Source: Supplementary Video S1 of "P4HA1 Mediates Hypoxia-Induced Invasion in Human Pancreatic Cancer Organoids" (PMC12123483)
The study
The authors grow organoids from surgically resected human pancreatic ductal adenocarcinomas (11 patients), embed them in collagen I gel, and film them in 20% or 1% oxygen to test whether oxygen level affects invasion into the gel, and which genes are involved. An organoid is scored as invasive if single cells or a cluster of leading cells enter the collagen; the traced outline of invasive organoids gives a circularity measure.

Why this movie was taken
It is the normoxia (20% oxygen) example, paired with a separate hypoxia movie. One greyscale panel, transmitted light (differential interference contrast, 10× objective), no fluorescent marker. The organoid appears to be unmodified; the patient line is not stated. The methods give 30 min between normoxia images over 3 to 4 days at 37°C, but 97 frames at that interval would be only 48 h, so the frame interval is uncertain. No clock is printed. Scale bar 100 µm.

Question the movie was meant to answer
Does an organoid in collagen I at normal oxygen invade the surrounding gel, and how do its shape and outline behave over time?

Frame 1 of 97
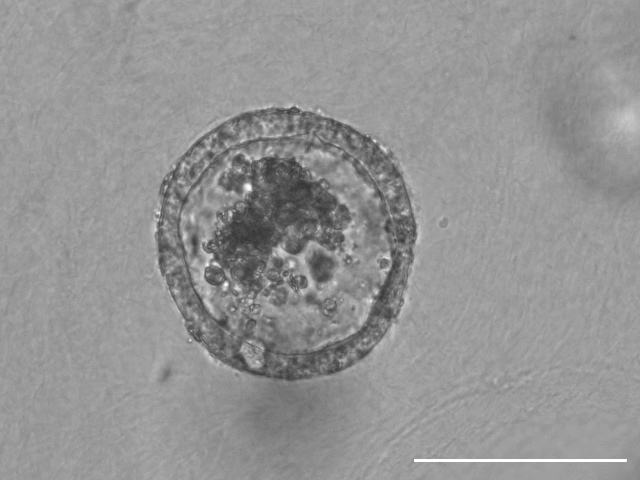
The tumour's duct-like carcinoma cells have built a closed epithelial cyst, about 120 µm across, in collagen I, the main fibrous protein of pancreatic tumour stroma. They form a wall some 10–13 µm thick, apparently one cell deep, around a fluid-filled lumen. The smooth inner border suggests that apical surfaces face the lumen and basal surfaces face the gel, though no polarity marker confirms this. In epithelial cysts generally, ion and fluid secretion inflates the lumen, while cell junctions and cortical actomyosin hold the wall together against that pressure.

The lumen holds a dark clump of rounded bodies and granules, probably dead cells shed from the wall, as is common in ductal organoids. One pale, rounded profile within the wall could be a cell entering division or a vacuolated or mucin-filled cell; later frames may tell.

The experiment asks whether, at 20% oxygen, these cells stay in the sheet or break out as single cells or a led cluster, which would require gripping, pulling on and probably degrading collagen. At present the organoid is non-invasive: its outline is nearly circular, with only tiny bumps at the basal surface, and no cell or strand enters the faintly fibrous gel around it.

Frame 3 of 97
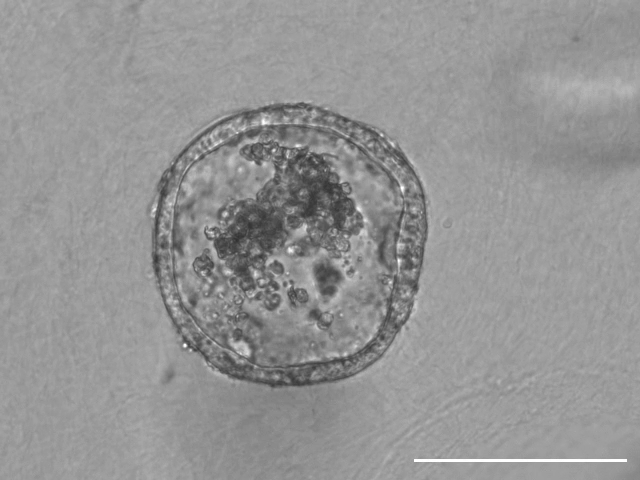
The carcinoma cells are inflating their cyst, most likely by moving ions and water into the lumen faster than fluid leaks out. The lumen widens from about 100 to 110 µm, while the whole organoid gains only about 6 µm in diameter because the wall thins from roughly 11 to 8–10 µm. Treated as a sphere, lumen volume rises by nearly a third while wall volume barely changes, so the existing cells have probably been stretched flatter rather than adding mass. A slight focus shift could account for part of this.

The pale profile in the wall now lies at, or just inside, the luminal border. That fits a cell being extruded apically, though a rounded mitotic cell or a vacuole bulging inward is still possible. The shed material spreads a little as its space enlarges.

The outline becomes slightly squarer but stays smooth, and no cell enters the collagen: this is expansion, not invasion.

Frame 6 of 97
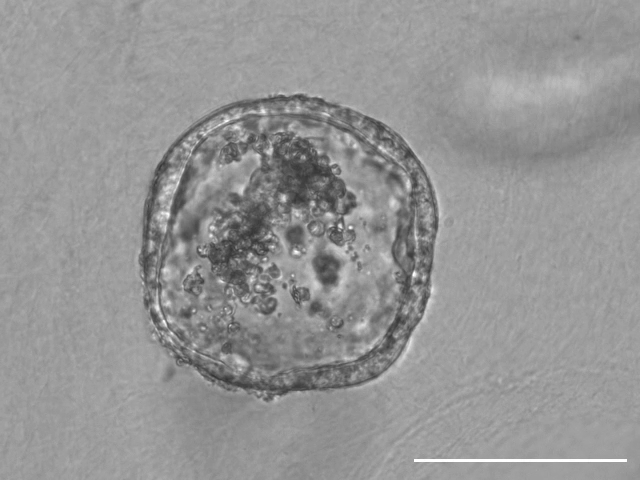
The carcinoma cells keep inflating the cyst, most likely by continued fluid secretion. The organoid widens steadily from about 130 to 139 µm, and treated as a sphere its lumen gains roughly a quarter in volume. The expansion is lopsided: relative to the gel, the wall near the pale profile moves out about 9 µm, against 3–7 µm around most of the rest. Yet the collagen 15–30 µm outside the wall does not measurably shift, so the cyst is hardly pushing its matrix; it may be filling slack or a fluid-filled space around itself. The wall stays near 9–11 µm while its perimeter lengthens, so the simple stretching proposed earlier fits this interval less well; cell swelling, growth or a change in focal section could contribute. The clump of shed cells loosens, probably passively.

The pale profile still overlaps the wall's luminal border rather than floating free, so extrusion is not supported; a vacuole or a swollen cell is now likelier. On the opposite side, a lens-shaped body bulges from the luminal face, perhaps a cell rounding up or loosening apically.

A few rounded knobs, only micrometres across, appear on the basal surface. They could be blebs, exploratory protrusions or attached debris. No cell body enters the collagen, so the organoid remains non-invasive.

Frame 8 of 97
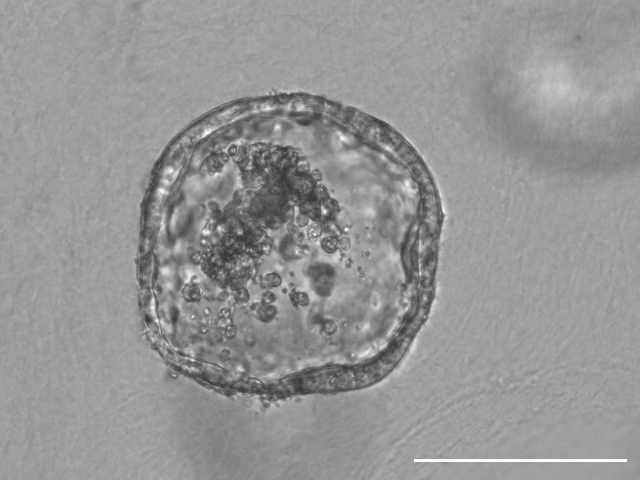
The carcinoma cells are still enlarging the cyst, but more slowly and unevenly: it widens by about 4–5 µm along one axis and hardly at all along the other. Continued secretion into the lumen probably drives this, with some parts of the wall yielding more than others. The surrounding collagen still does not measurably move, so uneven resistance from the gel is not supported as the cause. The wall is becoming less uniform too, at roughly 7–8 µm along the sides but about 12 µm in one stretch opposite the main clump, where cells may be taller or more crowded.

The pale profile in the wall swells, then disappears, leaving a flat luminal border and no matching released cell. This favours a fluid- or mucin-filled vacuole emptying into the lumen, although it could have left the focal plane. The lens-shaped body flattens against the wall, arguing against my suggestion that it was rounding up or detaching. Nearby shed cells drift and regroup, probably passively.

Tiny points and knobs persist on the basal surface, but none extends into a strand, so there is still no invasion.

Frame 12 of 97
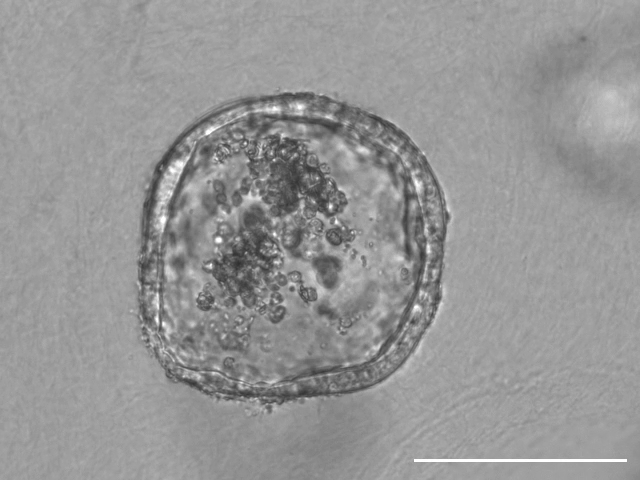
The carcinoma cells now enlarge the cyst only slowly: the outer diameter rises by about 2–3 µm, to roughly 145 µm, while the lumen hardly widens across this section. Secretion may be nearing balance with leakage and with tension in the stretched wall, although a small change in focal section could produce the same reading. The collagen just outside is not displaced, so there is no sign that it is being compressed and is holding the cyst back.

The wall cells instead redistribute. The stretch I described as thicker, possibly crowded, evens out to about 10 µm, so that state was temporary, while the opposite side thickens to around 10–12 µm. The lens-shaped body protrudes again briefly, then flattens into the wall. The luminal border ends straighter and more angular, perhaps as cells change height and apical tension shifts; without actin or junction markers, this is a guess.

The shed clump separates into two masses whose bodies mostly keep their arrangement, suggesting passive loosening of a weakly held aggregate rather than migration.

Basal knobs remain short and no cell enters the collagen, so the organoid is still non-invasive.

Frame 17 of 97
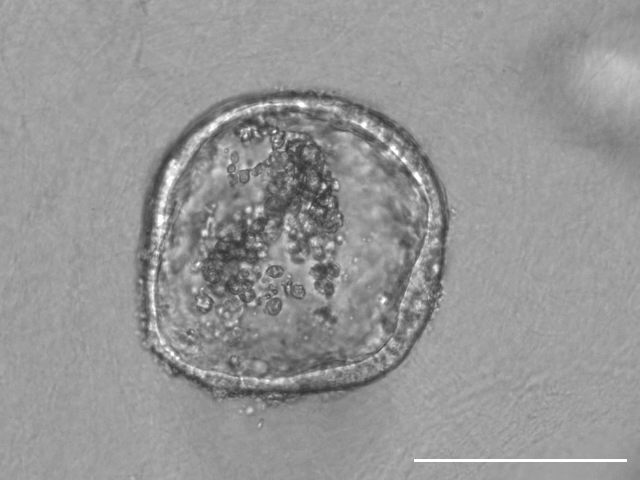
The carcinoma cells have stopped measurably inflating the cyst: its outer diameter holds at about 142–145 µm, consistent with secretion balanced by leakage and by tension in the wall. The collagen outside is still almost unmoved, so confinement by the gel is not the obvious brake. The wall still reshapes. Beside the right-hand branch of the shed clump, the luminal border first bulges inward as a lens, and the bulge then appears lower along the wall. By the end, the upper stretch has thinned to about 8 µm while the neighbouring lower stretch has thickened to about 13–15 µm. Cells may be sliding along the sheet or trading height as apical tension shifts, although the focal plane does shift during this interval and could exaggerate the difference.

The two masses of shed cells rejoin into an arch, so their separation was not lasting. Fluid movement, settling and sticky contacts between dead cells could explain this without active migration.

A few particles, much smaller than cells, lie just outside the basal surface, probably debris or blebs. No cell body or strand enters the collagen, so the organoid remains non-invasive.

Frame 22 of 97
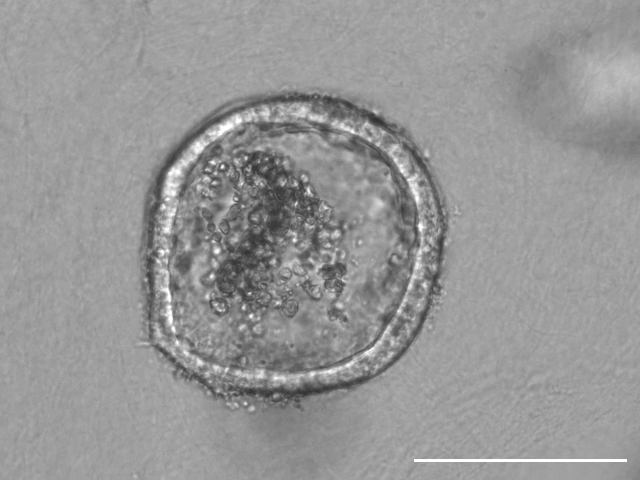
The carcinoma cells now grow taller around almost the whole cyst while its lumen contracts. The wall thickens gradually from mostly 7–10 µm to about 12–14 µm, and the lumen narrows from roughly 125 to 115 µm, yet the outer diameter falls by only 1–2 µm. Fluid leaking out or being reabsorbed, with the stretched cells recoiling, could explain this. Recoil alone should have pulled the outer surface in further, so cell swelling, growth or proliferation probably contributes; the focal plane is steady through this interval.

The surrounding collagen, still during inflation, now begins to creep inward by about 0.2–0.7 µm on all sides. The basal surface has therefore probably become attached to the matrix and is putting it under tension.

The local bulge near the shed clump flattens first, then the wall becomes more even, so that thick stretch was transient. The arch of dead cells closes into a denser mass, consistent with passive crowding in a smaller lumen.

Small rounded bodies become more obvious along the lower basal surface, and a fine spike a few micrometres long appears at the outline's sharpest corner; blebs, debris or an exploratory protrusion are all possible. No cell body enters the collagen, so invasion is still absent.

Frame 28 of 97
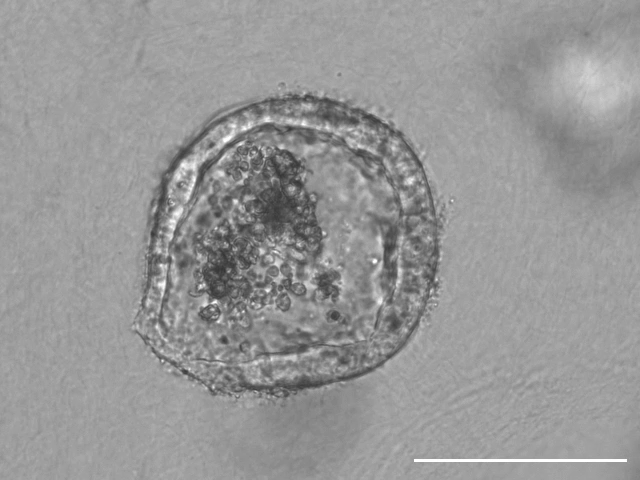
The carcinoma cells now pull on the collagen at one point on the basal side, at the corner where the fine spike appeared. This corner sharpens over several frames into a beak with a slightly concave flank, and the luminal border initially bends with it, so the sheet deforms as a unit rather than releasing a cell. The gel beside the beak is drawn toward the cyst by about 1.5 µm, against roughly 0.4–0.9 µm elsewhere, so tension is greatest there. Active traction by the beak's cells would do this, but so could a firm attachment resisting the cyst's slow contraction. The beak blunts abruptly and is pointed again one frame later; the focal plane shifts at the same time, so this flicker need not mean that the cells let go.

The lumen shrinks slightly further, to about 108–110 µm, and the wall becomes uneven, reaching about 16–18 µm on the side away from the beak and below, but staying near 8–10 µm above the beak. The luminal border turns angular late and quickly, suggesting uneven apical tension or falling pressure, although focus may contribute. Shed cells pack tighter, probably passively.

No cell or strand has entered the gel, so the beak is a site to watch, not yet invasion.

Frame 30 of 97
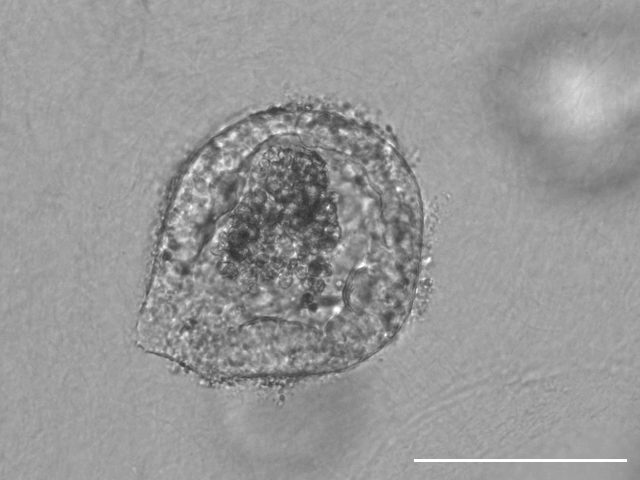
The cyst is now deflating quickly: its lumen narrows from about 109 to 85 µm and its outer diameter falls from roughly 137 to 127 µm within two frames. Treated as spheres, the lumen loses about half its volume while wall volume changes far less, so the carcinoma cells probably lose luminal fluid and recoil. A leak through loosened junctions or a small tear would fit; no rupture is visible. In other pancreatic organoids, opening tight junctions is enough to collapse the lumen (PMC12807866).

The collagen is dragged inward from all sides, by nearly 2 µm on average and most on the far side from the beak. Inflation never pushed this gel outward, so it is not simply springing back: the shrinking wall is pulling on matrix it is attached to, by elastic recoil, actomyosin contraction or both.

The wall gathers unevenly, staying near 13 µm at the top but reaching 25–30 µm below, where bulges separated by a cleft form on the luminal side. The sheet is probably buckling, although oblique sectioning may exaggerate this. Shed cells compact passively.

The beak blunts and sharpens again, its tip moving little as adjacent wall retracts, as expected if it is one of several attachments. Particles left outside the retreating side are probably held in the gel. No cell invades.

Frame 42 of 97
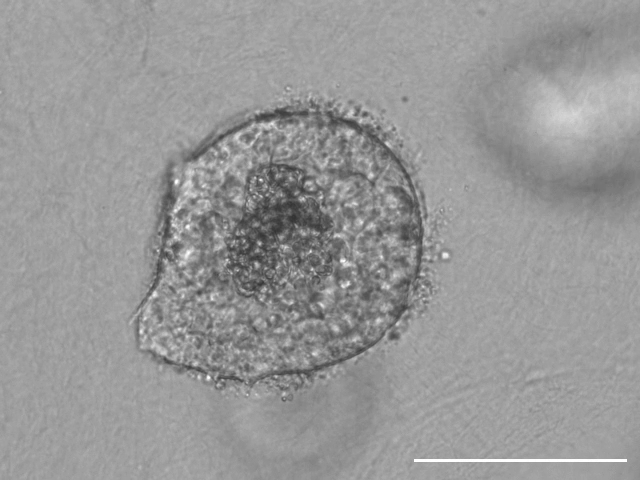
The carcinoma cells finish collapsing the cyst almost at once: within two frames its outer diameter falls to about 120 µm and no open lumen remains visible. The wall closes around the dead cells, now a compact core about 50 µm across. Fluid loss with elastic or actomyosin-driven recoil still fits, and the gel is pulled in slightly further as the lumen closes; some of the granular layer may be wall overlying the core rather than extra thickness.

The beak withdraws during this collapse and the outline becomes rounded. The cells then push back out on that side, lengthening the organoid to about 135 µm while the opposite edge barely moves. A broad, blunt beak with a concave flank re-forms, and a shoulder appears above it. Since no lumen reopens, local spreading or traction is likelier than renewed inflation. The gel supports this: it relaxes outward by up to about 1 µm on most sides, but beside the beak it is drawn inward a further 0.6 µm or so. Fine curved borders beside the core may be folds or reopening clefts.

Elsewhere the cells only reoccupy space the larger cyst once held, but the beak already reaches about 3–5 µm beyond the inflated cyst's wall. It remains part of the sheet, and no single cell or strand invades.

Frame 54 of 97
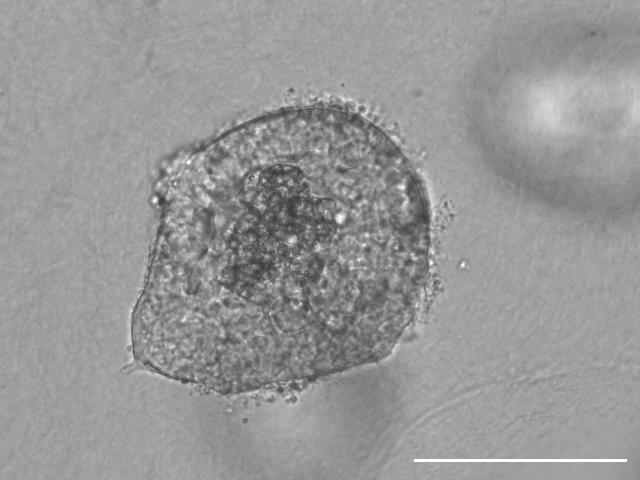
The carcinoma cells slowly enlarge the collapsed organoid, from about 134 to 140 µm across and 128 to 134 µm in height, although no broad lumen reopens. Growth or swelling of the cells could contribute, as could fluid collecting in small or out-of-focus spaces. Gains on several sides make the purely local spreading or traction I favoured earlier less sufficient. Curved borders beside the dead-cell core come and go, and a rounded profile 15–20 µm wide becomes clear below it late on. Reopening clefts, a vacuole or a swollen cell would fit; the core itself barely changes.

The former beak fills out into a broad lobe, and its concave flank nearly straightens. Late in the interval, a short forked spike, roughly 5–8 µm long, appears at its lower corner and persists. It could be a cell protrusion gripping collagen or a fibre pulled taut. The lower basal edge also straightens between two corners, suggesting tension between attachment points. No cell body follows the spike, so invasion is still absent.

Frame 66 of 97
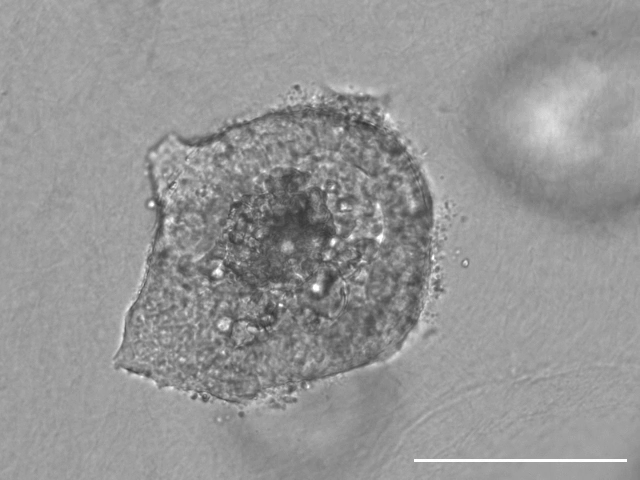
The carcinoma cells are now pushing into the collagen at separate points, the first credible start of invasion. At the lower corner, the spike shortens early, the corner sharpens again, and a forked extension about 15 µm long appears briefly. The broader, cell-filled corner then advances over its base, ending about 9 µm further out. That corrects my note that no cell body follows the spike. Its broad front now lies some 15 µm beyond where the inflated cyst's wall ever reached. The collagen just ahead of it does not measurably shift, so strong traction or pushing is not shown; the cells may clear or locally compact matrix as they advance. Mouse pancreatic cancer organoids likewise extend through collagen with negligible gel deformation (PMC9445099). At the shoulder above, a rounded bump grows into a flared lobe 15–20 µm wide, probably one or a few leading cells. A thin sheet-like protrusion also appears late at the top. All remain attached, while the opposite edge barely moves, so whole-cyst swelling cannot explain them.

Inside, a curved border persists beside the dead-cell core, enclosing rounded and refractile bodies. This supports partial lumen reopening with shedding of dying cells, although vacuoles or changed focus remain possible.

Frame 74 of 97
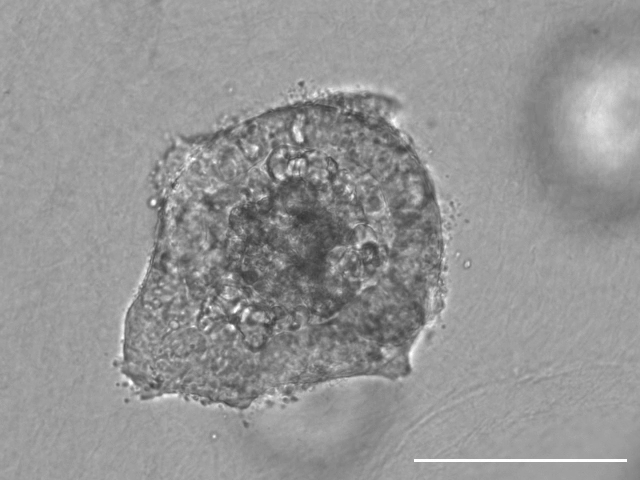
The carcinoma cells probe the collagen at shifting points while the lower corner keeps gaining ground as a broad front. Its thin tip blunts within a few frames and ends about 4 µm back, with granules at its edge that may be retraction remnants, but the cell-filled margin behind the tip fills outward by roughly 6 µm. Tip retraction and collective advance are therefore going on together. The shoulder's flared lobe shrinks to a plain corner, and only a blurred fringe is there at the end, so that site's push did not last.

At the opposite lower corner, a small point appears early and grows into a broad-based beak about 10 µm long with concave flanks. Cells gripping collagen would give this shape, but the gel beside it is not measurably drawn in, so pulling is a guess. The top protrusion changes repeatedly from peak to finger to rounded lobe, as an active leading edge would. The organoid's outlined area rises by only about 5%, concentrated at these corners, so growth is local rather than a general swelling. No cell detaches.

Inside, curved borders sharpen around the core, and clusters of rounded, refractile bodies gather above, beside and below it. This strengthens the case for partial lumen reopening with cell shedding, although vacuoles or a focus shift could contribute.

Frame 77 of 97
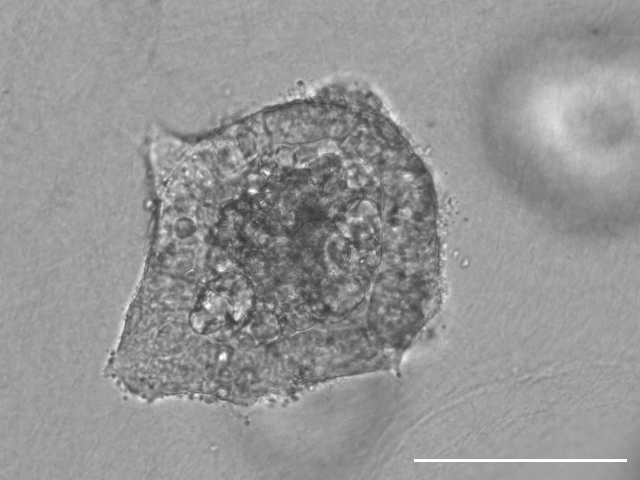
The carcinoma cells are reusing corners they had partly abandoned, cycling protrusion and retraction while the sheet stays intact. At the shoulder, a squared lobe appears, blurs and then re-forms as a pointed horn about 12 µm beyond its earlier plain corner. The tip of the lower corner below it also regains several micrometres, and the basal edge between them becomes taut and concave, as expected if cells at both corners hold on to collagen. The gel shifts inward by perhaps half a micrometre beside the lower corner, near the limit of detection, and not at all beside the horn, so any pulling is weak compared with the drag during the cyst's collapse. On the opposite side, the lower beak narrows to a short spike as its base withdraws, while the top protrusion changes from finger to peak to rounded lobe. Particles outside the nearly stationary far edge stay put, so drift cannot explain these movements. No cell detaches or leads a strand.

Inside, a smooth border now runs along the top and side of the core, strengthening the case for partial lumen reopening. The lower cluster gathers into a rounded group nearly 30 µm wide, and a round body about 10 µm wide becomes distinct in the wall, probably vacuoles or dying cells.

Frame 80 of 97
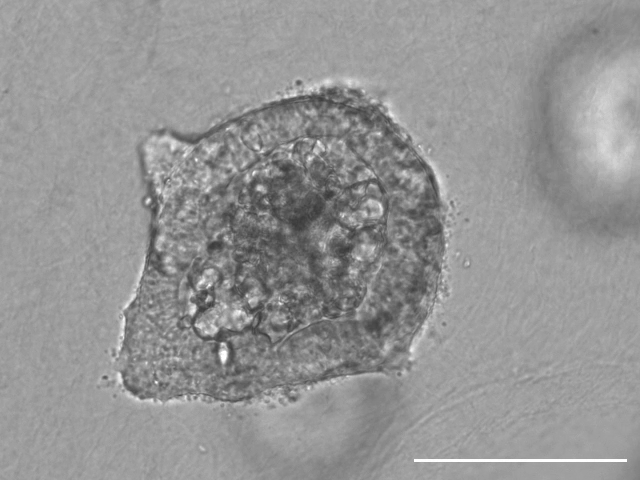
The carcinoma cells mostly withdraw their protrusions into the collagen but keep one at the shoulder. The lower corner below it drops back about 6–8 µm, mostly in a single frame, leaving particles outside the blunted, squared edge, as expected when adhesions release under tension. The opposite spike loses its length equally early, and the top lobe flattens after another brief peak. The shoulder horn instead broadens into a lobe roughly 20 µm wide, still continuous with the sheet. Protrusive activity therefore persists, but without detached cells or an advancing strand.

The lumen is probably reopening: a smooth border now follows the far side and bottom, separating a wall about 25 µm thick from a looser core. The rounded group breaks into irregular bodies facing this space, favouring vacuoles opening or dying cells being shed. The round body in the wall vanishes within one frame, so its identity stays unresolved. A bright body below the group lengthens; it could be a dying cell or a refractile inclusion.

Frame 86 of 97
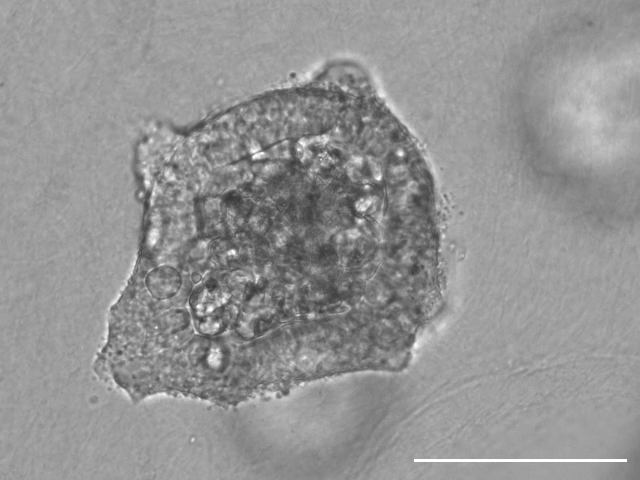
The carcinoma cells re-extend into the collagen, so the withdrawal in my last note was temporary. The lower corner beside the shoulder stays back for two frames, then advances mostly in one step and creeps on, ending about 8 µm further out relative to the gel, back among the particles it left behind. Its broad, cell-filled base and scalloped edge between small points fit several grips on collagen, although the gel ahead is not measurably pulled in. The top protrusion cycles from spike to low lobe to a taller spike, then a rounded lobe nearly 30 µm wide. The shoulder holds but frays, and the formerly quiet far side becomes notched, with a blurred flare. No cell detaches: the outline is less circular than the early cyst, and invasion remains a tentative, collective advance.

Inside, a nearly continuous luminal border becomes traceable mid-interval around loosened rounded bodies, strengthening lumen reopening. Fine radial striations in the top wall suggest tall cells. A round body in the wall enlarges to about 17 µm, possibly a vacuole or a cell rounding for division; no chromosomes are visible to decide.

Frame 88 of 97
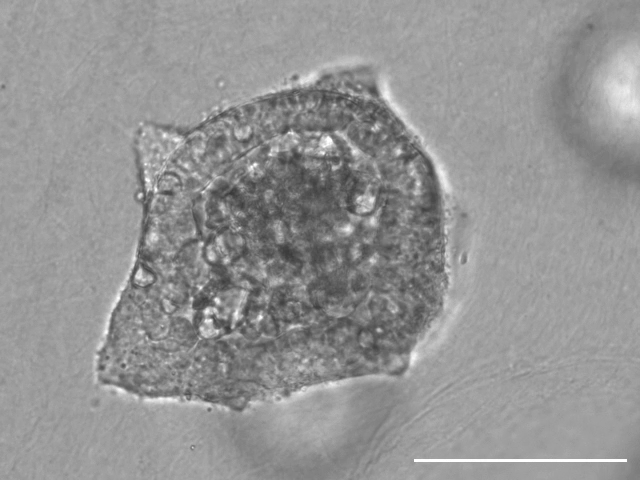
The carcinoma cells reorganise their grip on the collagen without advancing a strand. At the lower corner, the scalloped edge becomes a straight border ending in one sharp point within a single frame, as if several small protrusions had merged. The frayed shoulder tidies into a thin triangular sheet, and the top lobe sharpens to a peak, then blunts. The cyst's smooth, rounded wall is traceable inside both, so these are probably thin extensions of a few cells beyond an intact epithelium. On the far side, the notch fills and the edge advances 2–3 µm toward stationary particles. No cell detaches. The focal plane is shifting through the gel here, so some of this tidying may be a change of section.

The round body in the wall shrinks from about 17 to 10 µm as it shifts to the basal surface and becomes teardrop-shaped. If it is the same body, a vacuole or dying cell fits better than division, but a section through a different level of it would also look smaller.

A neighbouring out-of-focus body, probably another cyst, shrinks from one side, possibly by deflating.

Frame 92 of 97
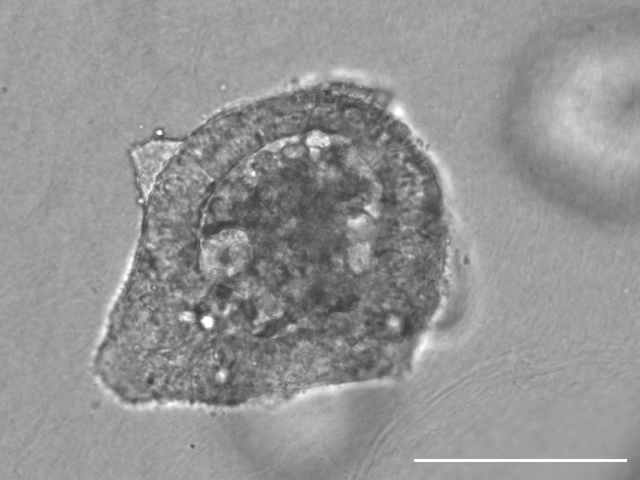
The carcinoma cells broaden their front at the lower corner without leaving the sheet. Its single sharp point divides into short spikes, then rounds into a blunt lobe. The edge beneath fills outward by about 5 µm and the neighbouring basal point disappears. This fits several small grips being replaced by one broader, cell-filled margin. The front here now lies about 30 µm beyond the wall of the inflated cyst, the deepest collective advance so far. The shoulder's thin triangular sheet persists, while the top protrusion sharpens, briefly extends sideways and flattens. On the lower far side, a blurred crescent becomes clearer, perhaps a protrusion above or below focus. No cell detaches.

Inside, the luminal border becomes a smooth arc along the top and shoulder side, and radial striations show more widely in a wall 20–25 µm thick, consistent with tall cells around a reopened lumen. The focal plane keeps shifting during this interval, so part of this clarity may come from a better section. The teardrop body narrows and vanishes without visible release, and may only have left focus.

The neighbouring body's near edge returns about 25 µm, so its shrinkage was temporary; it may be reinflating, though defocus could contribute.

